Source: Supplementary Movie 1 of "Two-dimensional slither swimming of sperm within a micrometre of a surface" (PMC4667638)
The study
The authors film live bull and human sperm in bulk liquid and very close to a glass surface, and compare how they swim.

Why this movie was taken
It compares bull sperm under three imaging methods, in raw semen (2 mPa·s, thawed from frozen stock). Left (a): bright-field, labelled "Bulk Swimming", focused away from surfaces. Middle (b): fluorescence, also bulk. Right (c): TIRF, labelled "Slither Swimming", the authors' name for the near-surface class. Live sperm are stained with SYBR 14. TIRF lights only a thin layer at the glass (cells within about 1.2 µm; penetration depth about 550 nm), and signal falls with distance from the glass. Images are inverted and contrast-adjusted, so in the fluorescence and TIRF panels dark means more signal. The panels show different fields and magnifications; each scale bar is 20 µm. Recorded at 50 frames per second, shown in real time; the printed clock runs from 0.00 to 9.40 s.

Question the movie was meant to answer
How do the heads and tails of bull sperm move in bulk liquid and next to a glass surface, and does the motion differ?

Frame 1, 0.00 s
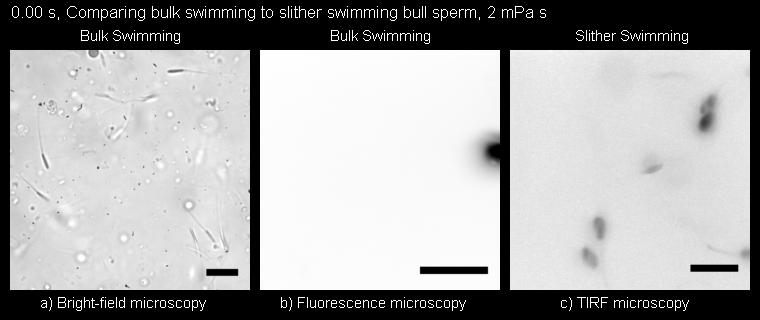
Each bull sperm is a self-propelled cell with a flat, paddle-shaped head packed with DNA, a mitochondria-rich midpiece and a long flagellum. In the flagellum, dynein motors slide axonemal microtubules against one another, and the sliding becomes bending waves that push on the fluid. At this scale viscosity overwhelms inertia, so a sperm advances only while its tail beats. In other work, mammalian sperm in open liquid commonly roll as they swim and tend to gather at surfaces. The experiment asks whether a nearby wall changes that head and tail motion.

At this instant, the bulk sperm in bright-field point in many directions, their slender heads and tails visible among semen particles, probably partly freezing extender. In fluorescence, one head lies at the field's edge, strongly stained by SYBR 14, which labels DNA in membrane-intact cells. In TIRF, several heads already lie within about a micrometre of the glass. Most show broad ovals roughly 10 µm long, suggesting that their flat faces lie nearly parallel to it. A fainter, wedge-shaped head is probably tilted or only partly within the illuminated layer. Faint tail segments also appear, so some flagella reach this layer too. Beating, rolling and swimming direction cannot be judged from one frame.

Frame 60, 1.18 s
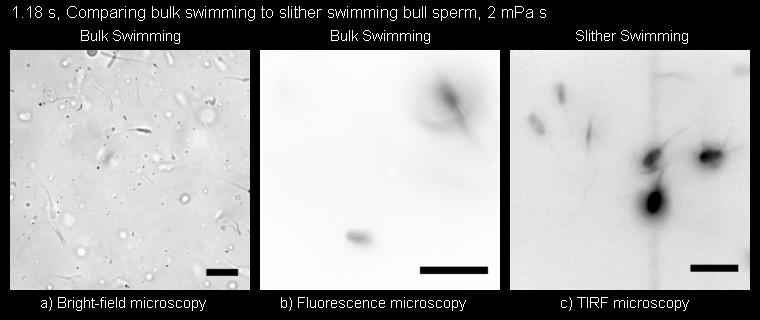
In bulk, the sperm roll as they swim, while near the glass they drive themselves along the surface with heads lying flat. In bright-field, one sperm's head turns from a pale paddle to a thin dark rod and back about every 0.13 s as it advances at roughly 40 µm/s with its tail behind it; another does so about every 0.10 s. A flat head seen alternately face-on and edge-on, this regularly, is best explained by rolling at about four to five turns per second. In bulk fluorescence, heads cross or vanish within a few tenths of a second, too briefly to follow a roll.

In TIRF, two neighbouring sperm travel about 55-60 µm in 1.18 s (roughly 50 µm/s), heads first with tails trailing, their heads swinging in the surface plane but staying broad. Another pair advances more slowly, at about 30 µm/s, and then separates. One head does not lie flat: it appears by about 0.5 s as a thin streak, probably edge-on, and barely moves (under 10 µm/s).

The wedge-shaped head stays put, so it is probably stuck; one swimmer slows and loses signal as it overlaps it, perhaps lifting slightly. Signal elsewhere rises toward mid-field, so uneven illumination could mimic changes in height.

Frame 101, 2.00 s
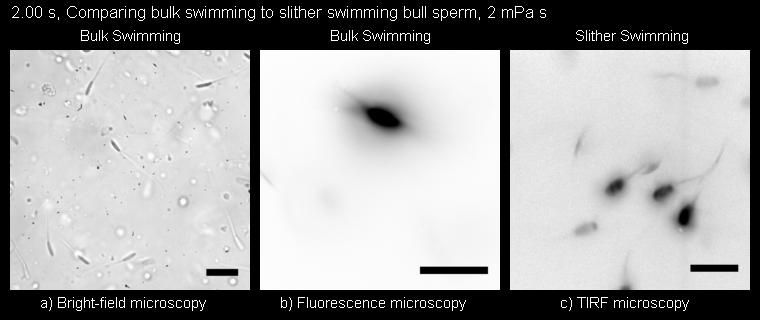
Next to the glass the flat head keeps one face toward the wall as the tail drives it forward, while in bulk the head turns about its long axis. In TIRF the four main swimmers stay broad ovals, moving at about 25-50 µm/s. Another crosses toward them at nearly 60 µm/s, so bulk flow cannot explain the motion. The thin, edge-on head still creeps at only about 5-15 µm/s, while its flat neighbours swim past. The swimmer overlapping the stuck wedge-shaped head regains signal on passing it, and one of an overlapping pair brightens as it pulls clear beside an already bright neighbour. Both suggest a cell riding slightly higher over another, then settling back. Tails stay visible for about 30 µm behind some heads, and one tail stretch goes from nearly straight to curved, so bending occurs at least partly parallel to the glass.

In bright-field, the two rolling heads keep their rhythm, turning edge-on every 0.10-0.13 s; one has now done so some fifteen times, about seven full turns if each edge-on view marks a half-turn. In bulk fluorescence, two heads cross at roughly 80-90 µm/s, and one changes from a broad oval to an intense, narrow spindle within 0.14 s, as such a turn would produce.

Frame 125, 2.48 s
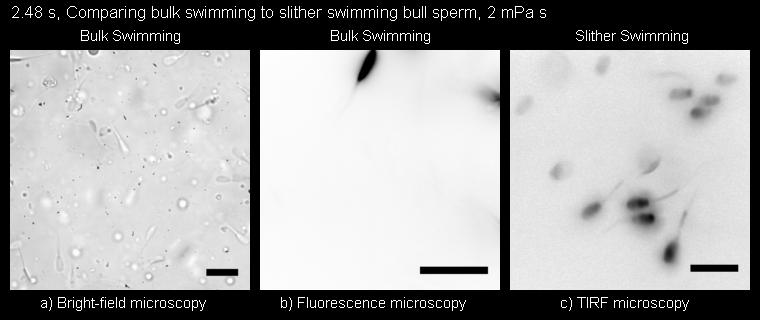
Near the glass, most sperm keep swimming as flat-lying paddles, and the one head that had stood narrow and edge-on now lies down: it broadens into an oval over 0.48 s. As it does so it speeds up, from creeping to about 30 µm/s over the interval and faster still at the end. So "one face toward the wall" holds for most heads, not all, and lying flat goes with swimming. The crossing swimmer, at about 50 µm/s, passes a slower cell side by side in the opposite direction; both stay broad, and neither visibly turns aside. Its signal rises mid-field before they meet, so uneven illumination may also explain some earlier brightening attributed to settling.

In bulk, bright-field heads go on alternating between edge-on and face-on. In bulk fluorescence, one head moves at roughly 85 µm/s and fades almost completely within 0.4 s, as expected if it leaves focus. Another, probably the same cell at both moments, switches its sharp edge to the opposite side of a blurred lobe within 0.08 s; a tilted flat head rolling would do this, though this pair of views alone could also be rocking.

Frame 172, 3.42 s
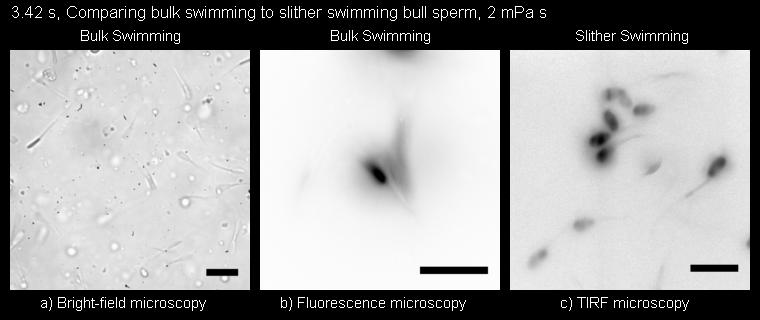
Near the glass, the flagellum now appears to swing each flat head from side to side within the surface plane. In TIRF, the crossing swimmer travels nearly 40 µm (about 40 µm/s) on a curved path. Its long axis swings repeatedly by tens of degrees, yet its head stays a broad oval. Tail bending parallel to the wall would produce this yaw, since the head must counter-rotate in viscous fluid. A cell going the other way rocks similarly at about 25 µm/s.

Three sperm cross together at up to 50 µm/s, overlapping side by side, then fan apart as another joins from a different direction. The joining cell gains signal sharply within 0.16 s of meeting them, then fades. A fixed mid-field illumination peak explains this poorly; it may be pressed toward the glass, though neighbours' scattered light could contribute.

In bulk, bright-field sperm advancing at about 25-35 µm/s turn edge-on every 0.12-0.14 s, so rolling continues there while near-wall heads only yaw. In bulk fluorescence, heads appear as spindles, diffuse discs or one-edged fans, consistent with varied tilt and depth, but none stays in view long enough to follow through a roll.

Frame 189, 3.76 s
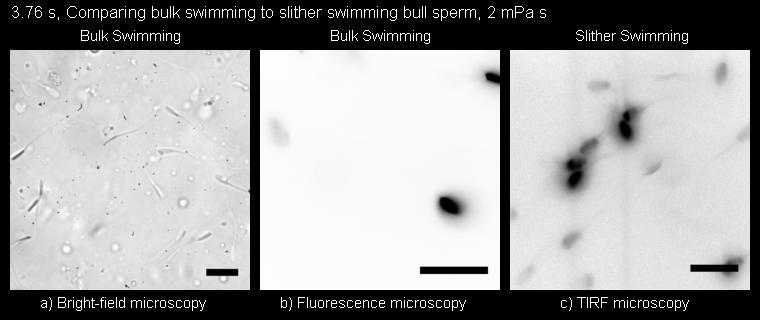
In bulk, the flat heads turn about their long axes several times a second, whereas near the glass they only swing within the surface plane. In bright-field, tracked heads again go edge-on about every 0.13 s. In bulk fluorescence, one head crossing at about 75 µm/s goes from an intense, narrow spindle to a faint blur and back within about 0.06 s, while its axis also swings. An edge-on paddle puts more dye in the light path, so a half-turn could explain this cycle, but it is twice as fast as the bright-field rhythm, so rocking or a brief depth change probably adds to it.

Near the glass, one swimmer's tail bends from nearly straight to curved as its broad head yaws, directly linking the in-plane beat to head swing. Three sperm keep travelling together at about 40 µm/s, the leading pair overlapping and still strongly signalling after about 15 µm, so fixed illumination alone cannot explain their brightness. Two other heads also intensify as they meet and overlap; summed or scattered fluorescence, or closer approach to the glass, could contribute.

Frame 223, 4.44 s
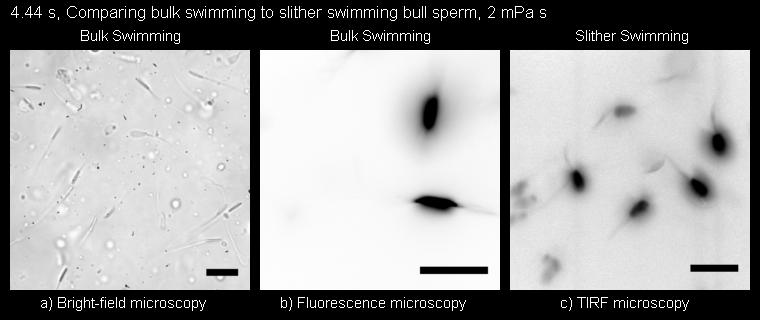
Near the glass, sperm change course while still lying flat: the tail steers within the surface plane. The last of the three TIRF companions slows to about 25 µm/s and turns by tens of degrees as its tail swings across, yet its head stays broad and strongly signalling. The leading pair pulls away at nearly 50 µm/s; their trailing tails reach the turning head, so contact or tail-driven flow may have deflected it.

Another swimmer crosses the stuck wedge-shaped head at nearly 60 µm/s, losing signal there and regaining it beyond, as earlier. Heads on either side intensify meanwhile, so fixed illumination cannot explain this dip; riding higher over the obstacle fits better. The wedge head stays put.

In bulk fluorescence, heads move at roughly 100 µm/s and soon blur or vanish. One, probably the same cell, goes from an intense, broad shape to a one-edged spindle within 0.12 s. This supports rolling or tilting, but shows that intensity alone cannot report edge-on orientation.

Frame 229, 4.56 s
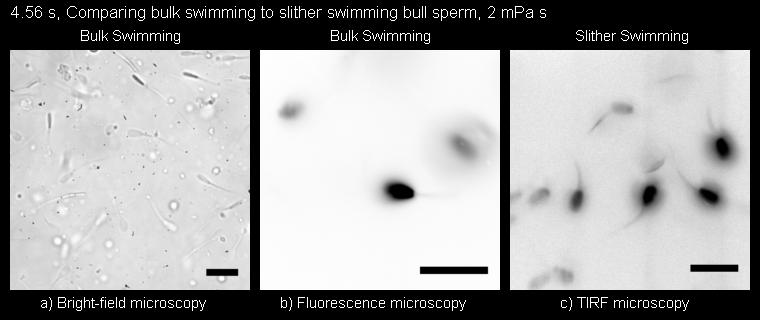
Bulk sperm repeatedly turn their flat heads between edge-on and face-on while advancing, and the fluorescent heads now show the same rolling as the bright-field ones. One fluorescent head stays strongly stained as it travels at about 100 µm/s with its tail trailing. Over 0.12 s it goes from narrow to broad, narrow and broad again. Narrow views about 0.1 s apart would mark half-turns, or roughly five rolls per second, near the upper end of the bright-field rate. A head entering the field alternates every 0.02 s, too fast for that rate, so rocking probably contributes there. A third head blurs and sharpens as its axis swings, resuming a similar orientation after about 0.1 s. This is consistent with a tail beat moving it sideways and in depth.

Near the glass, heads show no such alternation. One swimmer turns by tens of degrees at about 55 µm/s, staying broad and gaining signal. Another moves at about 70 µm/s while its tail straightens and its signal falls, perhaps lifting slightly or leaving stronger illumination.

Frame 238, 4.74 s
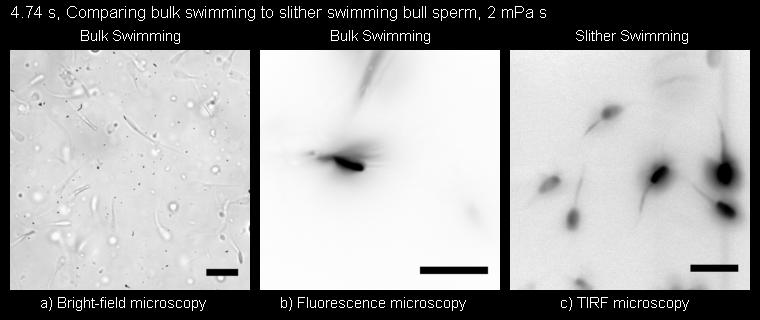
In bulk, the tail throws each head around in three dimensions, while near the glass it still swings heads almost wholly within the surface plane. In bulk fluorescence, the strongly stained sperm nets nearly 100 µm/s on a zigzag path: its head jumps about 8 µm sideways in 0.04 s, swings back, and goes from blunt and broad to a thin spindle in 0.02 s. It is probably broad again 0.08 s later, as rolling would produce, but a sperm coming the other way overlaps it, so identities become uncertain. A third head does not simply drift out of focus: it sharpens to a thin spindle and fades again every 0.08 s, with its axis returning to the same direction, as a regular beat or roll would produce.

Near the glass, two sperm converge at roughly 50-60 µm/s, still flat with tails trailing. Another yaws by tens of degrees while overlapping the stuck wedge head, staying strongly signalling, so crossing it need not lift a sperm much. One head moves about 4 µm toward a thin streak that touches it; whether the streak is its own tail or a neighbouring edge-on head is unclear, so its swimming direction is uncertain.

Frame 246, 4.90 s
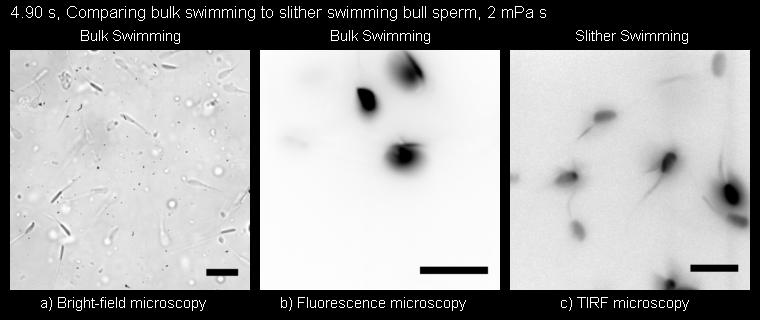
In bulk, several sperm turn their flat heads almost independently while swimming forward, so the reorientation comes from each cell's own beat rather than shared flow. In fluorescence, the two overlapping sperm separate. One, now distinguishable, goes from a broad teardrop to a thin spindle in 0.02 s and then to a diffuse disc. Its sharp edge switches sides and returns within about 0.08 s, while it nets roughly 80 µm/s. If each return is a half-turn, that is about six rolls per second, close to the earlier estimate, but rocking or depth change could also shift which edge is in focus. A neighbour entering at about 100 µm/s alternates between spindle and broad shapes too.

Near the glass, heads show no comparable flipping. One sperm, at about 50 µm/s, gains signal as it reaches another's trailing tail; contact may alter its height or tilt. Two others converge at 45-60 µm/s, and one fades toward the field edge, where weaker illumination could explain the loss. The head beside the thin streak moves on about 3-4 µm while yawing, the streak still against it.

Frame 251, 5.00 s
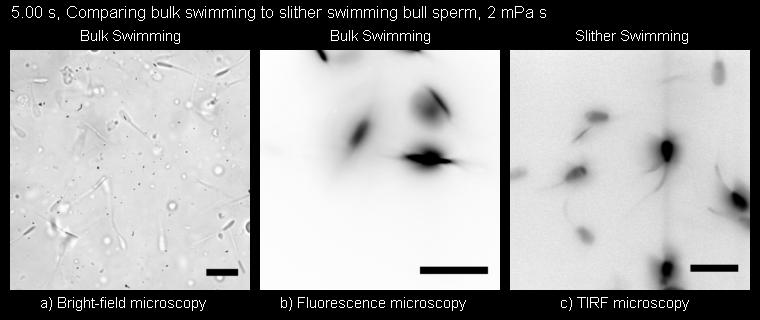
Each bulk sperm's tail beat carries its head sideways and in depth, then largely returns its tilt about 0.1 s later, while the cell keeps advancing. In fluorescence, one head goes from a one-edged fan through a faint disc to a sharp teardrop, then back to a fan, having netted about 12 µm. Another swings about 8 µm sideways and back, blurring midway. A third almost disappears as a faint disc, then returns as an intense spindle. The 0.1 s cycle fits a beat near 10 per second, or half-turns at about five rolls per second. The three blur almost together, so a brief focus shift may contribute, but they resharpen at different times.

Near the glass, no head blurs this way. One swimmer turns its broad head by about 30° over a curved tail while advancing at about 35 µm/s. It gains signal mid-field, as does another entering at nearly 60 µm/s, so stronger illumination there may explain the gain.

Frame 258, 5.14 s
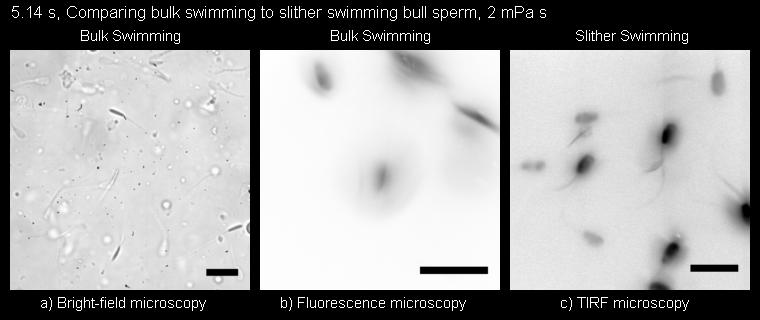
In bulk, each sperm tilts its head on its own schedule, which weakens the earlier idea that a brief focus shift blurs them together. In fluorescence, one head stays intensely sharp while two neighbours fade to faint patches; it blurs 0.02 s later, then becomes a one-edged fan. That head changes from a broad oval to a blurred disc within 0.04 s, probably rolling or pitching in depth as its tail beats. Another swings about 9 µm sideways in 0.04 s, then partly back, while netting roughly 100 µm/s. It fades as it advances, probably leaving focus, so its roll cannot be followed.

Near the glass, over the same 0.14 s, heads advance at about 30-60 µm/s without flipping. One yaws by tens of degrees, still broad and ahead of its curved tail, so its motion remains largely in-plane. Another gains signal well away from mid-field, where stronger illumination is a less likely cause; it may have settled closer or flatter to the glass. The slower head leaves the thin streak behind as a separate object, and a faint tail shows on its opposite side: the cell is swimming head first, and the streak is probably another sperm's head seen edge-on.

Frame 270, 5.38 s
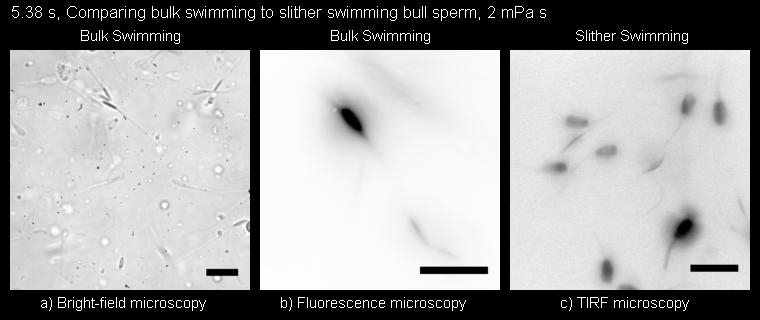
In bulk, the tail beat keeps tipping heads in and out of sharp view as the sperm travel. In fluorescence, one probably continuous head alternates from an intense spindle to a faint disc and back in 0.08 s while netting about 65 µm/s, as half-turns of a flat paddle would produce; rocking or a depth change could too. Another swings about 8 µm sideways in 0.04 s, fades for roughly 0.15 s, then returns as a thin spindle. So the earlier suggestion that a fading head was leaving focus need not mean it was gone. Both travel the same way at similar speeds, so drift may add to propulsion.

Near the glass, the tail reorients heads within the surface plane. Two sperm turn their long axes by about 60° yet stay broad, advancing at roughly 45-60 µm/s. One gains signal while the other fades, so height or illumination changes without flipping. Another stays intense after its neighbour leaves, so overlap cannot explain its signal.

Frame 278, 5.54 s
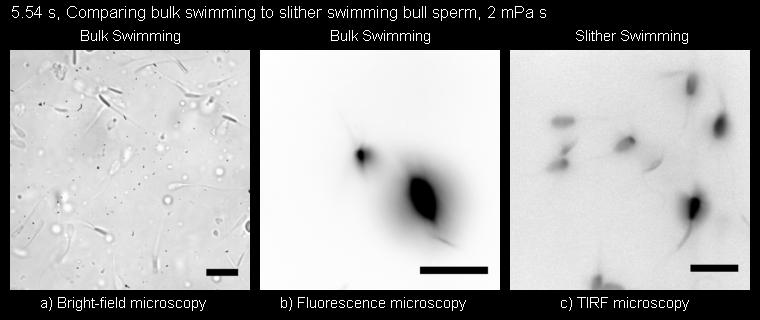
In bulk, each sperm continues to turn or tip its head on its own beat cycle. In fluorescence, one sperm nets about 11 µm (roughly 70 µm/s) as its head fades twice, about 0.08 s apart, with sharp, intense spindles between. Half-turns at that spacing would give about six rolls per second, though rocking or depth change remains possible. A second sperm, perhaps newly arrived, is sharp when the first fades and faint when it is sharp, so a shared focus shift cannot explain the pattern. It swims nearly the opposite way at about 120 µm/s, tail trailing, so drift cannot account for both. Its final width is partly glare from saturated signal, making orientation harder to judge.

Near the glass, the most strongly signalling sperm advances at about 60 µm/s while its straight tail curves and its still-broad head yaws by some 25°. Other heads move at roughly 35-55 µm/s in different directions without blinking out. A narrow streak between two heads might be a tilted head or a tail segment.

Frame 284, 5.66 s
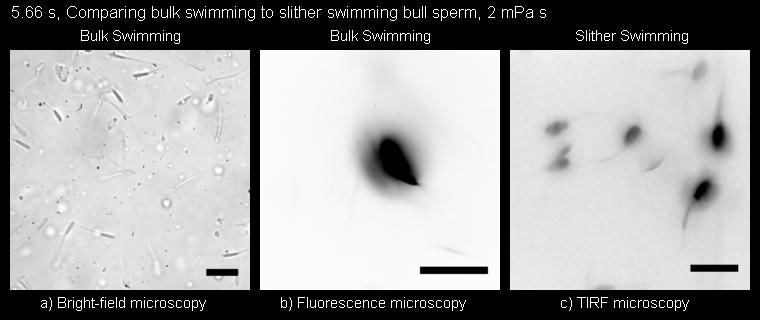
In bulk, two sperm swimming in nearly opposite directions pass through each other's projection, and each still reorients its head on its own. One goes from a compact one-edged fan to a slender, sharp rod in 0.02 s, as a paddle turning edge-on would. The other, advancing at roughly 120 µm/s, goes from spindle to broad oval to spindle within 0.04 s. At five to six rolls per second, half-turns should take about 0.09 s, so that flicker is probably rocking, pitch or depth change, and not every narrow view marks a half-turn. After they overlap, saturated signal hides which edge belongs to which cell.

Near the glass, a strongly signalling head yaws by about 30° over its curved tail while advancing at some 65 µm/s. A sperm coming toward it at about 40 µm/s gains signal as its trailing tail appears straight behind it, so head and tail probably settle closer to the glass. Another broad head fades but does not flip. The streak noted earlier widens into a small lobe, better matching a tilted head than a tail.

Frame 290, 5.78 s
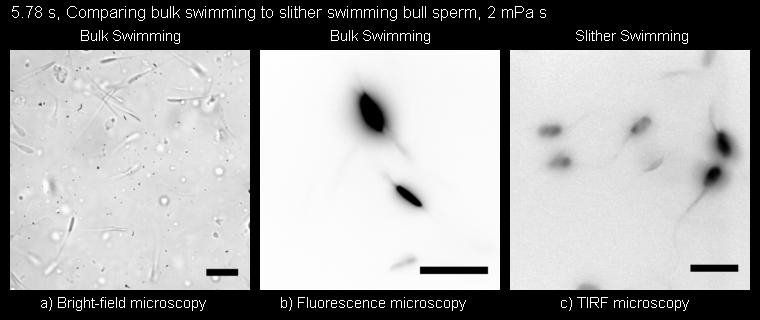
In bulk, the two overlapping sperm swim clear of each other, and each head again cycles through different tilts. In fluorescence, the faster one nets about 115 µm/s, so passing its neighbour did not visibly slow it. Its head goes from narrow to broad, to a faint core in a wide halo, then to an intense spindle 0.10 s after the first narrow view. That fits a half-turn at about five rolls per second, although the halo shows that depth also changes. The other nets only about 40 µm/s and alternates spindle, faint one-edged patch and spindle within 0.06 s, probably including rocking. Both sharpen together at the end, but the second was still intense when the first faded, so a shared focus shift explains little.

Near the glass, two strongly signalling sperm approach nearly head to head at about 35 and 65 µm/s. Neither flips: one yaws roughly 25° as its tail curves, while about 30 µm of the other's tail lies within the lit layer.

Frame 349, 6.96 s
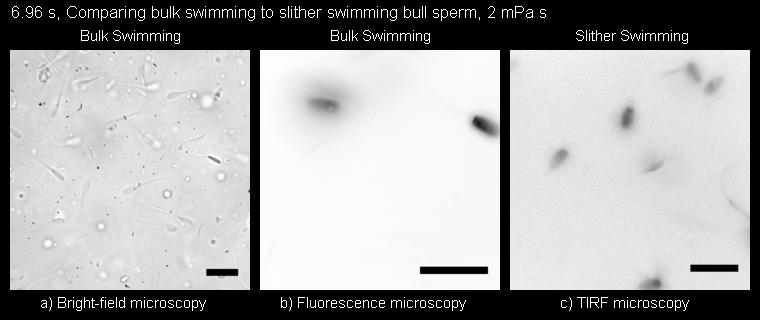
Near the glass, the two approaching sperm slip past each other side by side and keep swimming, so close contact neither stops them nor flips them off the wall. Their flat heads touch or overlap in projection at 5.98 s, then separate in opposite directions at about 37 µm/s each. One loses signal and looks narrower as it goes, so it may be tilting or lifting, though weaker illumination toward the field edge could also dim it. A sperm entering from that edge gains signal as it heads toward mid-field, consistent with uneven illumination.

Another head stays within about 2 µm of its position for over a second while its axis swings by tens of degrees. Its tail is probably still beating, but the head may be lightly stuck to the glass.

In bulk, rolling continues throughout: bright-field heads turn from dark edge-on rods to pale paddles and back every 0.11-0.15 s, several of them many times in a row. In bulk fluorescence, sperm pass at about 80-120 µm/s, and one becomes a sharp spindle every 0.04 s, its axis switching between two directions and returning after 0.08 s. That is faster than the rolls, so this head is probably also being swung sideways and in depth by its tail. Others spread into wide halos, showing that they occupy different depths.

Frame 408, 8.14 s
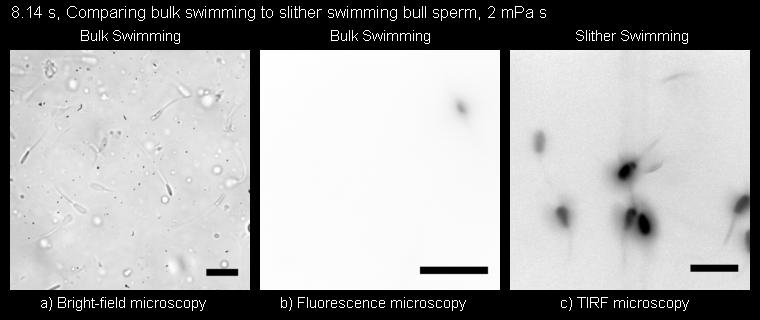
Near the glass, converging sperm come into side-by-side contact and keep swimming flat, their tails driving them along the wall. In TIRF, one sperm advances at about 38 µm/s past the stuck wedge head and meets another coming the other way at about 60 µm/s; their broad heads end up touching or overlapping. The first intensified sharply within about 6 µm of travel as its tail appeared behind it. It probably settled closer to the glass, though mid-field illumination may add. A third, at nearly 50 µm/s, overlaps the wedge head while staying intense, so again crossing need not lift a sperm much.

The nearly stationary head noted earlier, probably the same cell, now turns and creeps about 8 µm in 0.6 s. It was stalled or only loosely held, not firmly stuck.

In bulk fluorescence, one head, at 80-100 µm/s, blurs and returns to an intense spindle about every 0.1 s for three cycles, then spreads into a wide ringed halo as its depth shifts. That spacing fits half-turns at about five rolls per second. In bright-field, sperm swimming at about 35 µm/s turn edge-on every 0.15 s, a slower roll, so the rate varies from cell to cell.

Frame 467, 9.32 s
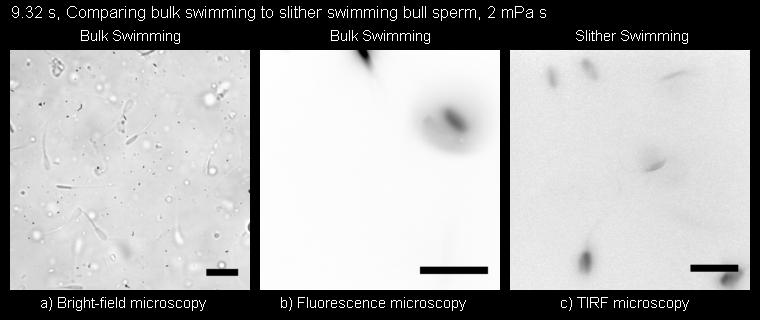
Near the glass, the tails drive meeting sperm past one another along the wall, with drag or contact probably slowing one of them for a while. In TIRF, the side-by-side pair separates in opposite directions. One of them, still swimming at about 50 µm/s, then overlaps the sperm that had been crossing the wedge head. That cell manages only about 20 µm/s during the encounter, then reaches 50 µm/s once clear. Their signals trade places as they pass, perhaps because one rides closer to the glass, though summed fluorescence contributes. Both fade away from mid-field, as uneven illumination would predict.

Two parallel swimmers narrow near 8.7 s and broaden again, so flat heads probably still tilt somewhat, but neither becomes an edge-on rod; one swings in-plane about once every 0.3 s instead of rolling. The wedge head never moves, confirming that it is stuck.

In bulk fluorescence, one small, faint head swims into the field at nearly 40 µm/s, then stays within about 5 µm for the last second, its outline changing continually while strongly stained sperm pass beside it. It is one cell; it may be pointing and swimming mainly in depth, or held by something unseen.

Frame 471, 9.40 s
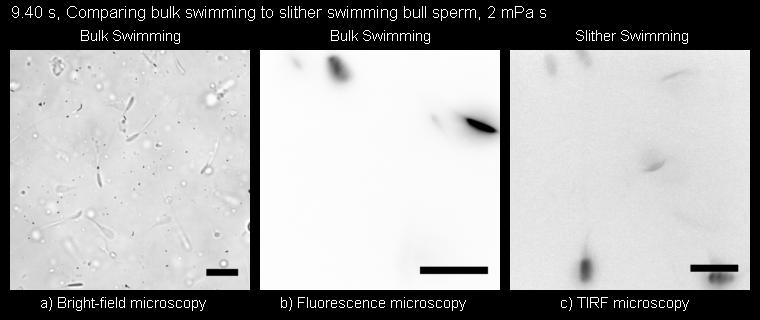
In bulk, each tail still whips its head through different tilts, while near the glass the heads stay flat to the end. In fluorescence, one strongly stained head goes from an intense spindle through a streak and a faint halo back to an intense spindle in 0.06 s. It lurches forward, back and forward again, netting about 95 µm/s as it passes the faint hovering head, which stays in place. The neighbouring head blurs 0.02 s earlier and returns as a spindle while the first is faint, then broadens as its axis swings about 60°, so a shared focus shift cannot explain both. At 0.06 s, these returns are faster than the half-turns seen elsewhere in bulk, so they probably combine rolling with rocking and depth change.

Near the glass, one broad head advances at about 45 µm/s ahead of its trailing tail, another swings within the surface plane, and two fade as they leave at about 60 µm/s. None flips.

